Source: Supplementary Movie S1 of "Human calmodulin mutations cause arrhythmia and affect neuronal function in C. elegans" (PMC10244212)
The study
Calmodulin is a calcium sensor protein found in all tissues. The authors used CRISPR/Cas9 to make the worm's only calmodulin gene, cmd-1, encode the human protein (strain hcmd-1), then added single mutations found in patients with cardiac arrhythmia (N54I, D96V or N98S). They test these worms for growth, rhythmic behaviours, movement and nerve function.

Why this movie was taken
It is an example of an hcmd-1(D96V) worm being moved with a platinum picker, as in routine maintenance; Movie S2 shows the hcmd-1 control. D96V strongly impairs calcium binding by calmodulin. In the matching assay, adults on NGM agar plates were moved one at a time to another place on the plate and watched afterwards. Single panel, greyscale, with no fluorescent marker described. The printed clock runs from 0.0 to 108.0 s; distinct images are about 0.3 s apart (worked out from the frame count). Scale bar 300 µm. The microscope used for this movie is not stated.

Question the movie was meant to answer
How does an hcmd-1(D96V) worm move and hold its body before and after being moved with the picker?

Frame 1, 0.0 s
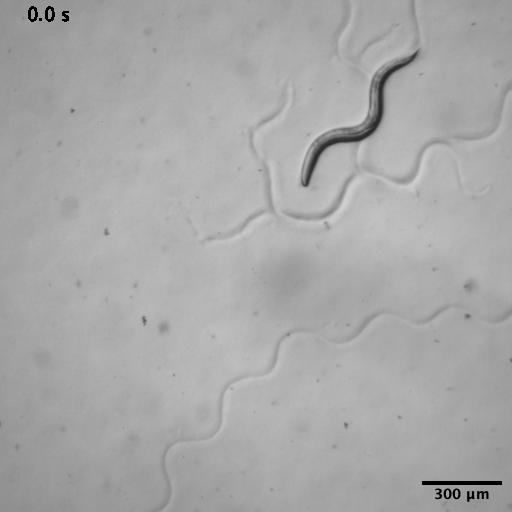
The system is a single *C. elegans* adult on agar, a sheet of dorsal and ventral body-wall muscle driven by motor neurons. Normally, cholinergic neurons contract the muscle on one side while GABAergic neurons relax the other, and stretch feedback passes this alternating bend along the body, so the worm crawls on its side in a sinusoidal wave. Calcium triggers both transmitter release and contraction. Calmodulin reads calcium signals and tunes targets such as ion channels, CaMKII and calcineurin, so D96V, which weakens its calcium binding, could alter the excitability of neurons, muscle or both. Picking adds a strong mechanical challenge: known touch circuits normally turn such stimuli into escape, and the movie asks what this mutant does instead.

Before transfer, the worm holds smooth alternating bends with no coiling or kinking, so its motor circuit is patterning opposing muscles in a coordinated way. Its blunt end is probably the head and its tapered end the tail. It is about 0.7 mm long, small for an adult, though stage and genotype cannot be separated here. Regular wavy grooves in the agar record earlier crawling, and the short branches near the worm suggest reversals and turns, but their maker is unknown. One still frame cannot show whether it is moving.

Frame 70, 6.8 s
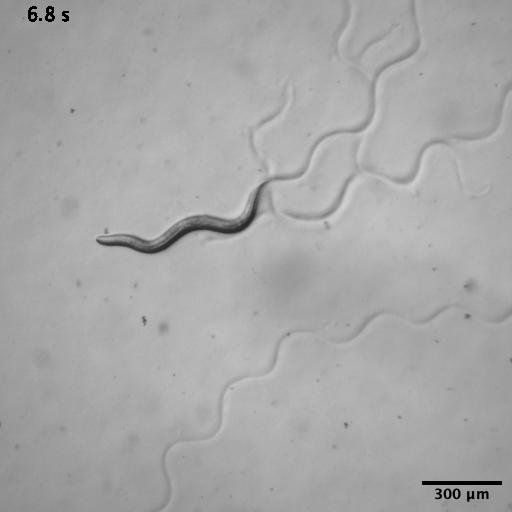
The worm is crawling forward steadily, so before transfer its D96V calmodulin still supports a working forward circuit. The blunt end leads throughout, confirming it as the head, which swings from side to side about once a second. Each new bend stays nearly fixed on the agar while the body slides through it, and the tapered tail retraces the same groove. This means contraction is being handed from head to tail with little slipping.

The worm covers roughly 0.8 mm in 6.8 s, about 0.12 mm/s, within the range of wild-type crawling in other studies. It shows no reversal, pause or coil in the sampled frames. From other work, such a run relies on AVB interneurons and B-type motor neurons, with stretch feedback carrying the bend backward. Calcium-dependent release and muscle contraction are therefore adequate at rest; this baseline cannot show how the system handles picking.

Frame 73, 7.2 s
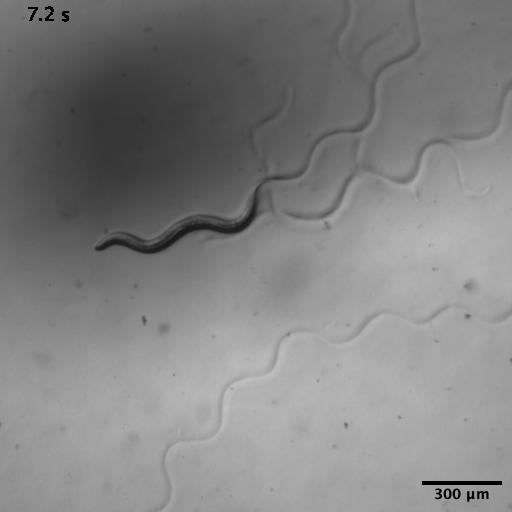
The worm is still in its forward cycle and has not reacted as the picker, probably, comes in above the plate, dimming the light around its head and front half. Muscle on one side of the head and neck is shortening, so the head curls progressively to that side and starts the next bend. This swing was already under way before the shadow arrived, so it is part of the ongoing rhythm and not a startle. The bends behind the neck stay in place on the agar, and the tail slips only slightly along its groove.

No contact is visible, so touch receptor neurons such as ALM, AVM and PLM have probably not yet been strongly driven. In other work, *C. elegans* avoids bright blue or ultraviolet light through LITE-1, whereas this is a loss of light, a weak trigger at most. The unchanged posture therefore gives a last pre-contact baseline: any sharp change from here can be compared with intact, ongoing motor patterning.

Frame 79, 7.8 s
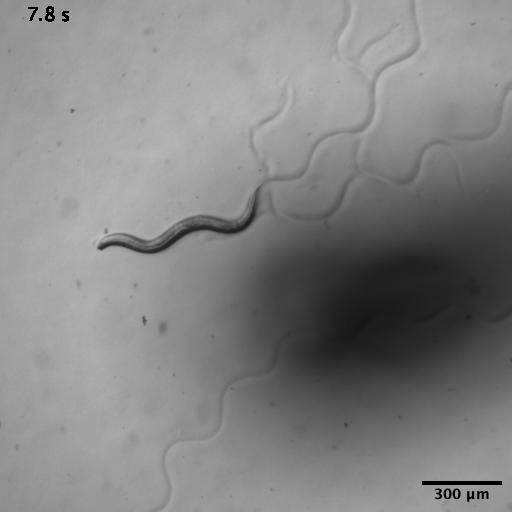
The worm has paused its forward run, although its head circuit is still active. At the earlier speed it should have advanced about 70 µm in this interval, but the head tip ends almost where it began, perhaps drawn back by about 10 µm, and the body bends and tail hold their places. The head straightens and then bends back to its original side, so head and neck muscles are still being driven, probably by head motor neurons such as RMD and SMD, without the bend being passed along the body as propulsion.

The picker's shadow sweeps from beside the head to beyond the tail with no visible contact. Vibration or air movement could have halted the run through mechanosensory neurons, but a spontaneous pause or the start of a reversal is equally possible. The smooth posture shows no coiling or obvious whole-body contraction. The 7.2 s note was therefore too quick to call that frame the last pre-contact baseline.

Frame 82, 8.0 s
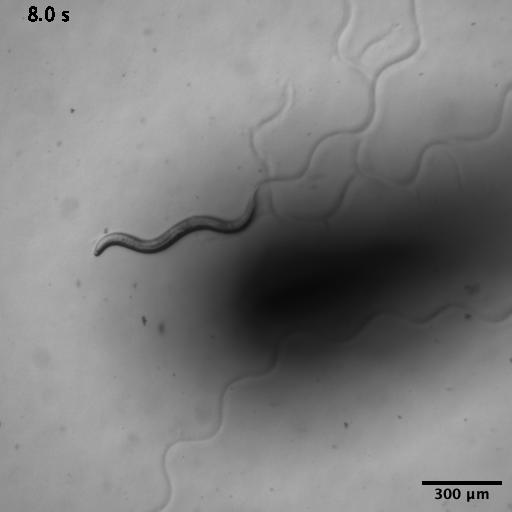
The worm has probably resumed its forward run, or had barely stopped. Its head tip reaches about 25–30 µm further along the curve of the neck, close to the advance expected at its earlier speed, while the tail appears to slip slightly along its groove. Muscle on the inner side of the head bend is shortening more strongly, so the bend deepens, while the bends behind it stay fixed on the agar. This fits head and B-type motor neurons driving the next wave, although a head swing alone could explain part of the tip's movement.

The pause inferred at 7.8 s is now less certain, because body bends that stay fixed on the agar are also normal during forward crawling.

The picker's shadow deepens beside the rear half, so the tool is probably being lowered, but no contact is visible. The worm shows no reversal, coil or overall shortening, giving no sign yet of a strong mechanosensory response.

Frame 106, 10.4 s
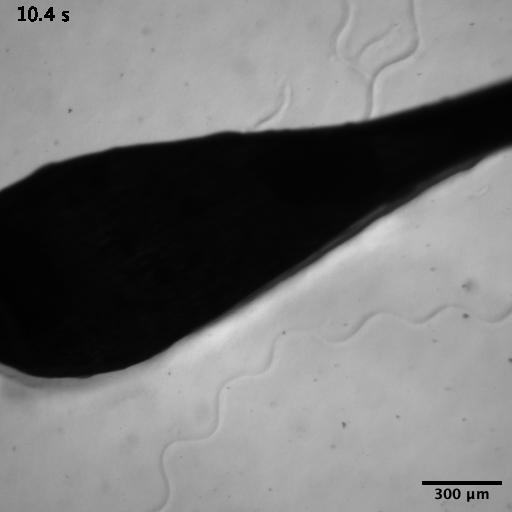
The worm kept crawling into the pick: by 8.4 s its head tip had advanced about another 50 µm, matching its earlier 0.12 mm/s, and the head bend had deepened. This supports the forward wave having resumed by 8.0 s, and makes any halt at 7.8 s very brief. No withdrawal is seen before the platinum hides the whole animal by 8.8 s.

The decisive stimulus probably comes next. From about 9.6 s the agar beside the tool buckles, and the platinum pushes toward and beyond the head's last position, draws back at 10.0 s and pushes again, as in scooping. In other work, pressure this strong would drive both gentle-touch neurons and harsh-touch neurons such as PVD, which feed the AVA and AVB command interneurons. D96V calmodulin could change how that drive is passed on or shut off.

The worm's own response is hidden: at 10.0 s no worm is clear on the scraped agar ahead, but continued crawling would still leave it under the platinum. Whether it is already lifted cannot be told.

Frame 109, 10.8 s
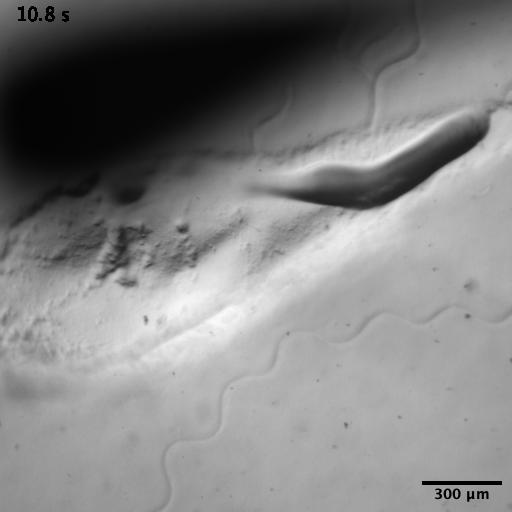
The worm has probably just been lifted off the agar, so its motor circuit would now be working without the surface it pushes against. As the platinum rises and blurs out of focus by 10.8 s, it uncovers scraped agar with no recognisable animal. The smooth, bent dark form beneath the former shank tapers like a worm, but at about 0.9 mm long and up to 140 µm wide it is longer and much thicker than this animal and shows no gut or pharynx. It is more likely a dent or furrow in the agar, not a contracted posture. The worm could also still lie in the shadow.

If carried, it is probably held by a wet film, with touch and stretch neurons sensing sudden pressure and changed load. D96 lies in calmodulin's C-lobe, which in mammalian heart cells helps calcium close L-type channels. If the worm channel EGL-19 relies on it similarly, strong stimulation might leave excitation prolonged, but no response is visible yet.

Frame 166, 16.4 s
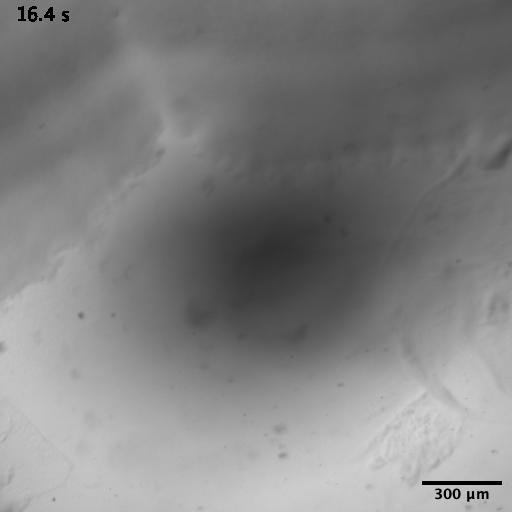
The worm is now almost certainly on the platinum and off the agar, so this interval is unseen handling time rather than a recorded response. Once the tool clears the pick site by 11.8 s, no animal remains there. The thick bent form keeps exactly the same shape through 12.8 s, which supports it being an agar dent and makes the earlier possibility of a worm hidden in shadow unlikely.

By 13.6 s the view has moved to a different place on the plate, with no worm visible. The diffuse shadow over its centre at 16.4 s is probably the picker returning to set the animal down.

The worm has therefore probably spent at least 5 s held by a wet film. There its touch and stretch neurons could keep firing, while its muscles lack agar to push against. Whether D96V calmodulin leaves calcium-dependent excitation prolonged after such stimulation can only be judged on release; wild-type worms usually crawl away soon after transfer.

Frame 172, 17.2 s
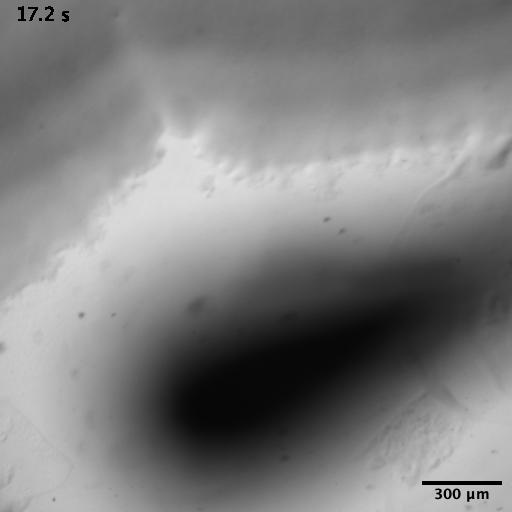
The worm is still out of sight and probably still held on the platinum, about to be pressed back onto agar. Between 16.4 and 17.2 s the faint shadow darkens and narrows into a tool-shaped band that sweeps across the new site, which supports the earlier reading that the picker was returning. Its edges remain blurred, so it is probably still above the surface, and the agar shows no buckling that would mark contact. No worm can be made out on the exposed agar.

No response can therefore be scored yet, but the coming contact should act as a fresh stimulus. In other work, gentle-touch neurons using MEC-4 channels fire mainly when force is applied or removed and adapt quickly to steady pressure. Set-down would then drive them again, perhaps adding to any excitation left from the pick. Whether D96V calmodulin alters that response remains open.

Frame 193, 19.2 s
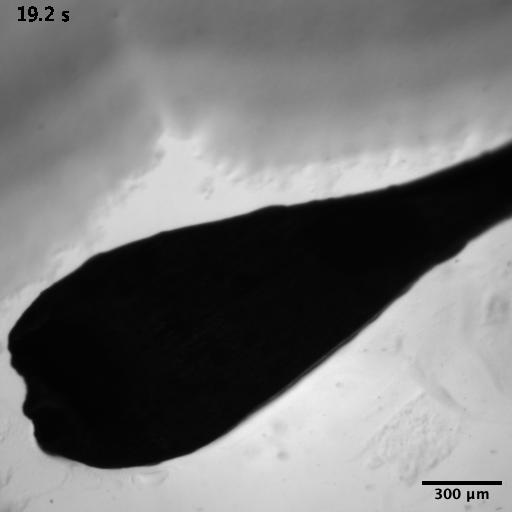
The worm is probably at the moment of being returned to agar, still hidden on or under the platinum. Between 17.2 and 18.4 s the picker's edges sharpen steadily, and by 18.8–19.2 s they are crisp as the tool slides forward over the site, so it has come down to, or very near, the surface. By 19.2 s the agar beside its lower edge brightens and a thin line follows that edge. This may be a liquid film bridging metal and agar, which would fit first contact, but the line cannot be identified as the worm.

The animal has now been out of sight for about 10 s. Gentle-touch currents usually adapt well within a second, so the pick alone should no longer be driving those neurons strongly. An abnormal posture on release would therefore point to a lasting change in neurons or muscle, or to a fresh response to set-down; this movie alone may not separate them.

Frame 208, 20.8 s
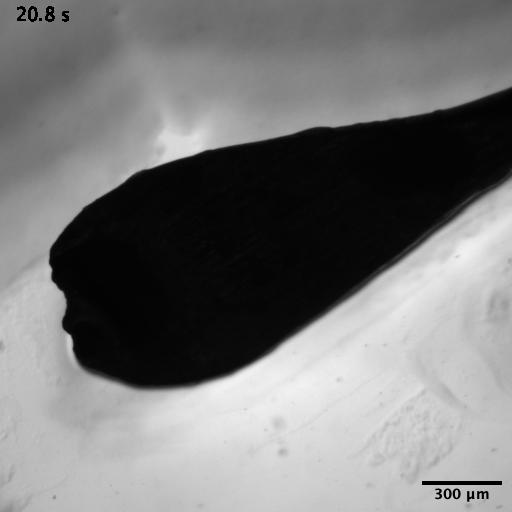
The worm is probably being wiped back onto the agar now, so it would be feeling shear and pressure as well as contact, but it remains hidden. The platinum edges forward slightly until 19.4 s, then drags sideways and back by roughly 350 µm by 20.8 s. A bright rim forms intermittently at its tip from 20.0 s, and the agar beside its trailing edge becomes shaded and streaked, which supports true contact. The thin line seen at 19.2 s moves with the tool, so it is probably liquid film or the metal's edge, not the animal.

The newly exposed strip holds no worm, so it has not been left there and is probably still under or stuck to the platinum. A stroke like this keeps changing the force on the skin, so adapting gentle-touch neurons could fire repeatedly, and harsh-touch neurons could join in. This makes set-down a sustained stimulus just before release; the D96V response to it is still unseen.

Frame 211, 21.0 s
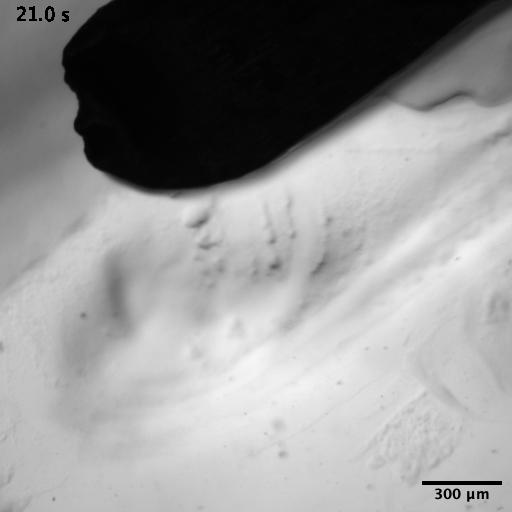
The worm is probably still stuck to or under the platinum, and the stroke dragging it over the agar has become much faster. The tool moves sideways about 750 µm, roughly one body length, in 0.2 s, some 30 times the animal's earlier crawling speed. The uncovered strip shows a broad dent, furrows, and small lumps with short streaks along the stroke, confirming that the platinum pressed on this surface. None has the length or tapered outline of the worm, so it has not been released there. The lumps may be torn agar or bacteria from the pick; if bacteria, they could help hold the worm, as well as the wet film proposed earlier.

If the worm shared this contact, its cuticle probably met a rapid change in shear, the kind of force that in other work drives gentle-touch neurons well, while strong pressure could also recruit PVD. The D96V response remains unseen.

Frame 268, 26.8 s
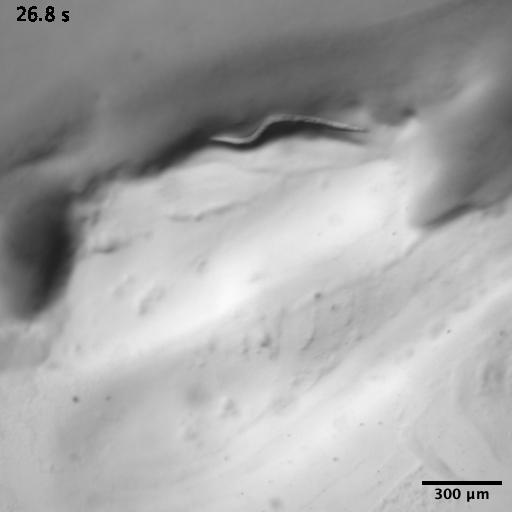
The worm has been released against the gouged agar, and it does not crawl away, although its head moves from the first moment it is seen. As the platinum leaves at 22.4 s, a slender, tapered, wavy form about 0.64 mm long is uncovered along the edge of the gouge, with one end drawn back and curved. Within 0.4 s that end reaches about 50 µm outward, and it then makes small nods of about 10–15 µm. Such movement relative to the agar identifies the form as the living worm and the moving end as probably its head.

The head may have been released from a brief contraction, or freed as the tool and the gel rebounded. Over the next 3 s the body slides headward by only about 20 µm, some 6 µm/s, with its one sharp bend and one long shallow bend in place; the plate is then moved.

The motor fault is therefore selective: head muscle is being driven, but no bend travels along the body. Muscles on both sides could be held in tonic contraction by calcium entry that is poorly shut off, ventral-cord drive could be low, or liquid at the ridge could hold the body.

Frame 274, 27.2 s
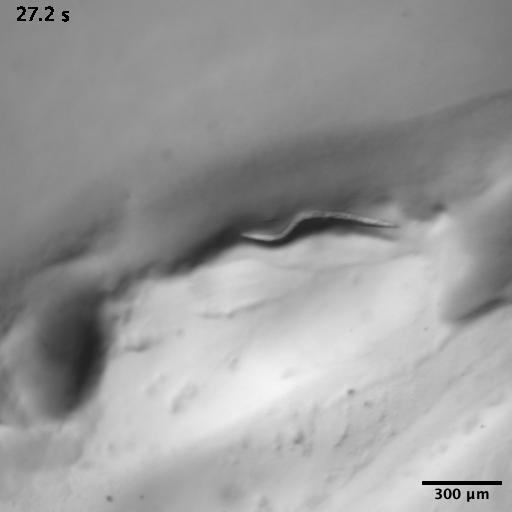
The worm still shows no crawling wave, now nearly 5 s after it was uncovered. While the plate slides roughly 380 µm, both main bends and the tail travel with neighbouring marks in the agar, to within about 10 µm. In 0.4 s its earlier rhythm would have carried the body about 50 µm forward, so body propulsion is clearly missing. This step is too short, and the plate movement too large, to test whether the small head nods continue.

Moving the plate may also be a weak vibration stimulus. In wild type, a sharp tap often triggers a reversal through touch neurons and AVA/AVD; none is visible here, but the slide is gentler and the window short. Held body contraction, lost motor-neuron drive and liquid trapping all remain possible for the body, whereas a shutdown of every motor circuit does not fit the head movements already seen.

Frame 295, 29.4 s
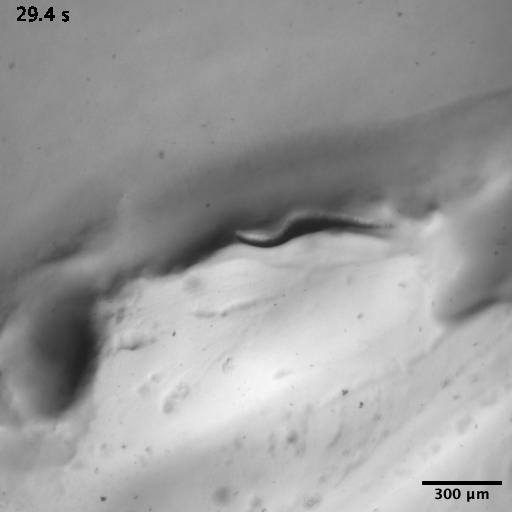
The worm's head is still active while its body stays put, so this is a block of locomotion and not paralysis. Between 27.4 and 28.2 s, with agar and focus steady, the head tip reaches about 15 µm outward and its curve changes. The body bends and tail move only with the agar marks. Refocusing then blurs the view and changes the outline from pale to dark, which is not contraction; once sharp again, about 29.0–29.4 s, the head shows a changed curve.

At its earlier pace, the animal would have crawled some 0.26 mm in this interval. Head motor neurons such as RMD and SMD are probably still firing, but the small bends they make are not handed to the ventral cord.

In other work, gentle-touch currents fade within a second, so touch input alone should be over. Continuing excitation would need lasting circuit activity or calcium channels that close poorly; in worms, gain-of-function EGL-19 channels produce myotonic phenotypes (PMC7255766). Low ventral-cord drive, handling injury and trapping at the ridge remain possible.

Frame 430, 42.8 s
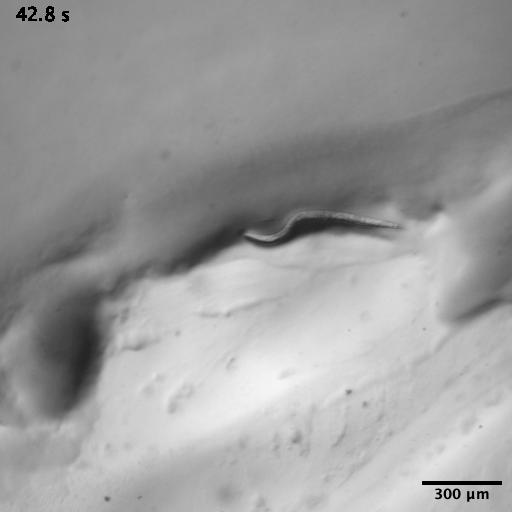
The worm's head twitches repeatedly while its body hardly moves, about 20 s after release. The tip nods up and down and is briefly pulled back, with about a dozen changes of nodding direction in 13 s, each at least 10 µm, and several quick retractions of 15–20 µm that begin and end within a second. The timing is irregular, unlike the broad swing of about once a second before picking. Body texture stays within about 5 µm of its place until about 41.5 s, then starts to slip tailward by roughly 10 µm.

The animal would have crawled about 1.6 mm in this time. It measures about 0.64 mm along its midline, against 0.70–0.73 mm before, so muscles on both sides may be mildly co-contracted, though a tilted lie on the ridge could also shorten its outline.

Sharp axial pulls suggest brief bursts in which opposing head muscles contract together, a spasm-like pattern that neuron or muscle hyperexcitability could produce. An RIS-type shutdown, which stops the head too, does not fit. The hcmd-1 worm in Movie S2 crawls free of its own lump within about a second.

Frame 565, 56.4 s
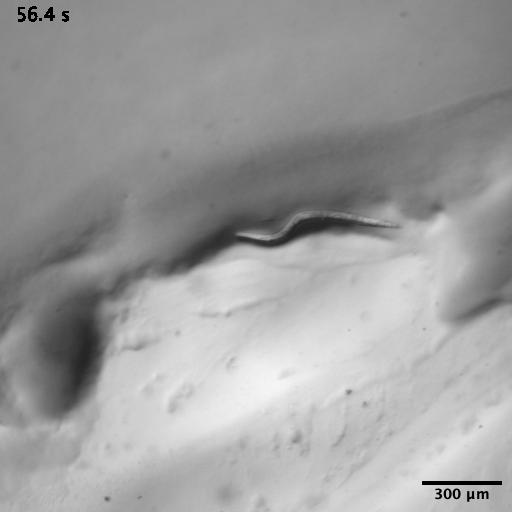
The worm's head keeps twitching, and now its whole body joins in with short backward slips, so the body is neither paralysed nor fixed to the ridge. At about 43.2 s the head is snatched back some 25–30 µm in 0.4 s. The body slides tailward about 20 µm by 44 s, then eases forward to its start by about 47 s. The head also reaches outward by 49.6 s and draws back about 30 µm by 54 s, as the body makes a second slip of roughly 10–15 µm, and both have recovered by 56.4 s. Smaller nods continue about once a second.

The main bends keep their shape and place because the body slides through them, as in a very short reversal. Backward drive through AVA and A-type motor neurons, or shortening of the front muscles that tugs the rest, could each do this. Either way, muscle force is transmitted to the tail.

What is still missing is a bend handed from head to tail. Irregular bursts that involve opposing muscles together, failed B-type drive or liquid drag could each block it.

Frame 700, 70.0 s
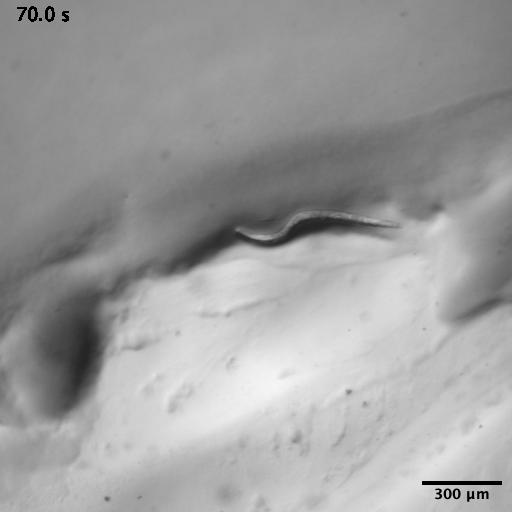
The worm's spasm-like retractions are growing, although it still makes no net progress about 47 s after release. After smaller nods and a draw-back near 58–59 s, the head is pulled back about 70 µm from 60.4 to 61.8 s as the neck bend tightens. The whole body follows, sliding tailward about 30 µm by 62.8 s, then returning by about 65 s. Another slip of about 20 µm runs from 67.8 to 69.2 s and is reversed by 70.0 s, when the tip curls toward the ridge. Quick nods run through all this, with nearly two changes of direction per second, so the head is not slower than before picking but smaller and less regular in its movement.

The head withdraws further than the tail, so the front of the body shortens or folds first and probably tugs the rest. This could come from bursts shared by opposing head and neck muscles, or from brief AVA-driven reversals.

In other work, each segment is recruited by stretch from the bend ahead. These nods are too small, or too poorly timed, to start a forward wave. Because the body slides freely, rigid trapping now looks unlikely.

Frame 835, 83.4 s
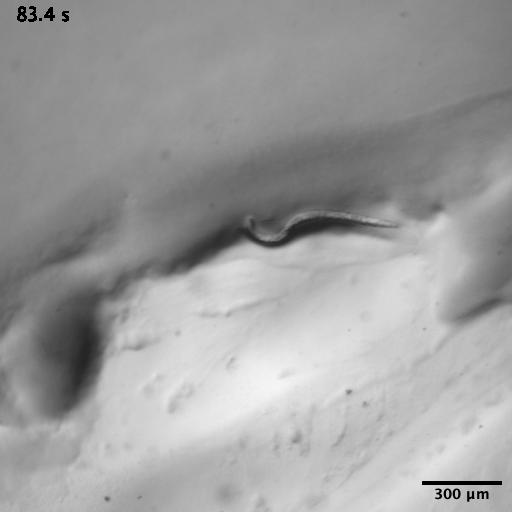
The worm makes its largest backward slip yet, and afterwards its body keeps moving forward. A small slip of about 15–20 µm comes at 72–73 s. From 75.4 to 78.8 s head and tail then shift tailward together by about 70 µm, near 20 µm/s, so this is the biggest of the repeated backward slips and not the first body movement. By 83.4 s the tail has slid forward to about its start, at roughly 14 µm/s, a little over a tenth of its former pace. The main bends stay nearly in place as the body slides through them, so it is following its own track, not stretching.

This argues against fixed trapping and rigid whole-body contraction, though liquid drag could still slow it. Switching from backward to forward suggests that AVA/A-type and then AVB/B-type circuits can drive body muscle, if weakly.

Head and neck muscles on one side shorten strongly at 79.2–79.6 s and hook the head. It flicks straight at 80.0 s, hooks again from about 80.8 s and is tightest by 83.4 s. These larger, longer-lasting bends replace the small nods, and might be enough to recruit the next segment through stretch.

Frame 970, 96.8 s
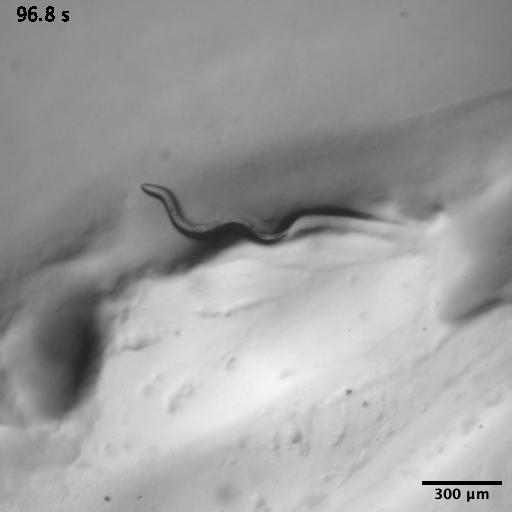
The worm has recovered a true forward-crawling wave, about 65 s after release. Its body keeps creeping forward at about 11 µm/s while the head is still hooked, and speeds up as the head opens from the hook after about 85.6 s and swings to the opposite side by 88.0 s. From there the body follows the head's path: the old bends stay fixed on the agar, new alternating bends form at the head, and the tail leaves an empty groove. B-type motor neurons are therefore probably again passing each bend backward. The forward creep was under way before the hook reached its tightest, so the hook may have helped the next segments but need not have started the movement.

Forward speed reaches about 35–50 µm/s, over a third of the pre-pick pace. The main head bends change side only about every 4 s, but quick nods of the tip still ride on them, some less than half a second apart near 96 s. Head drive is thus not yet regular even though the wave has returned.

Lasting injury or fixed rigid contraction now looks unlikely. A block that fades over a minute could reflect slow calcium clearance, peptide inhibition or draining liquid, but crawling restarted while the body still lay along the ridge.

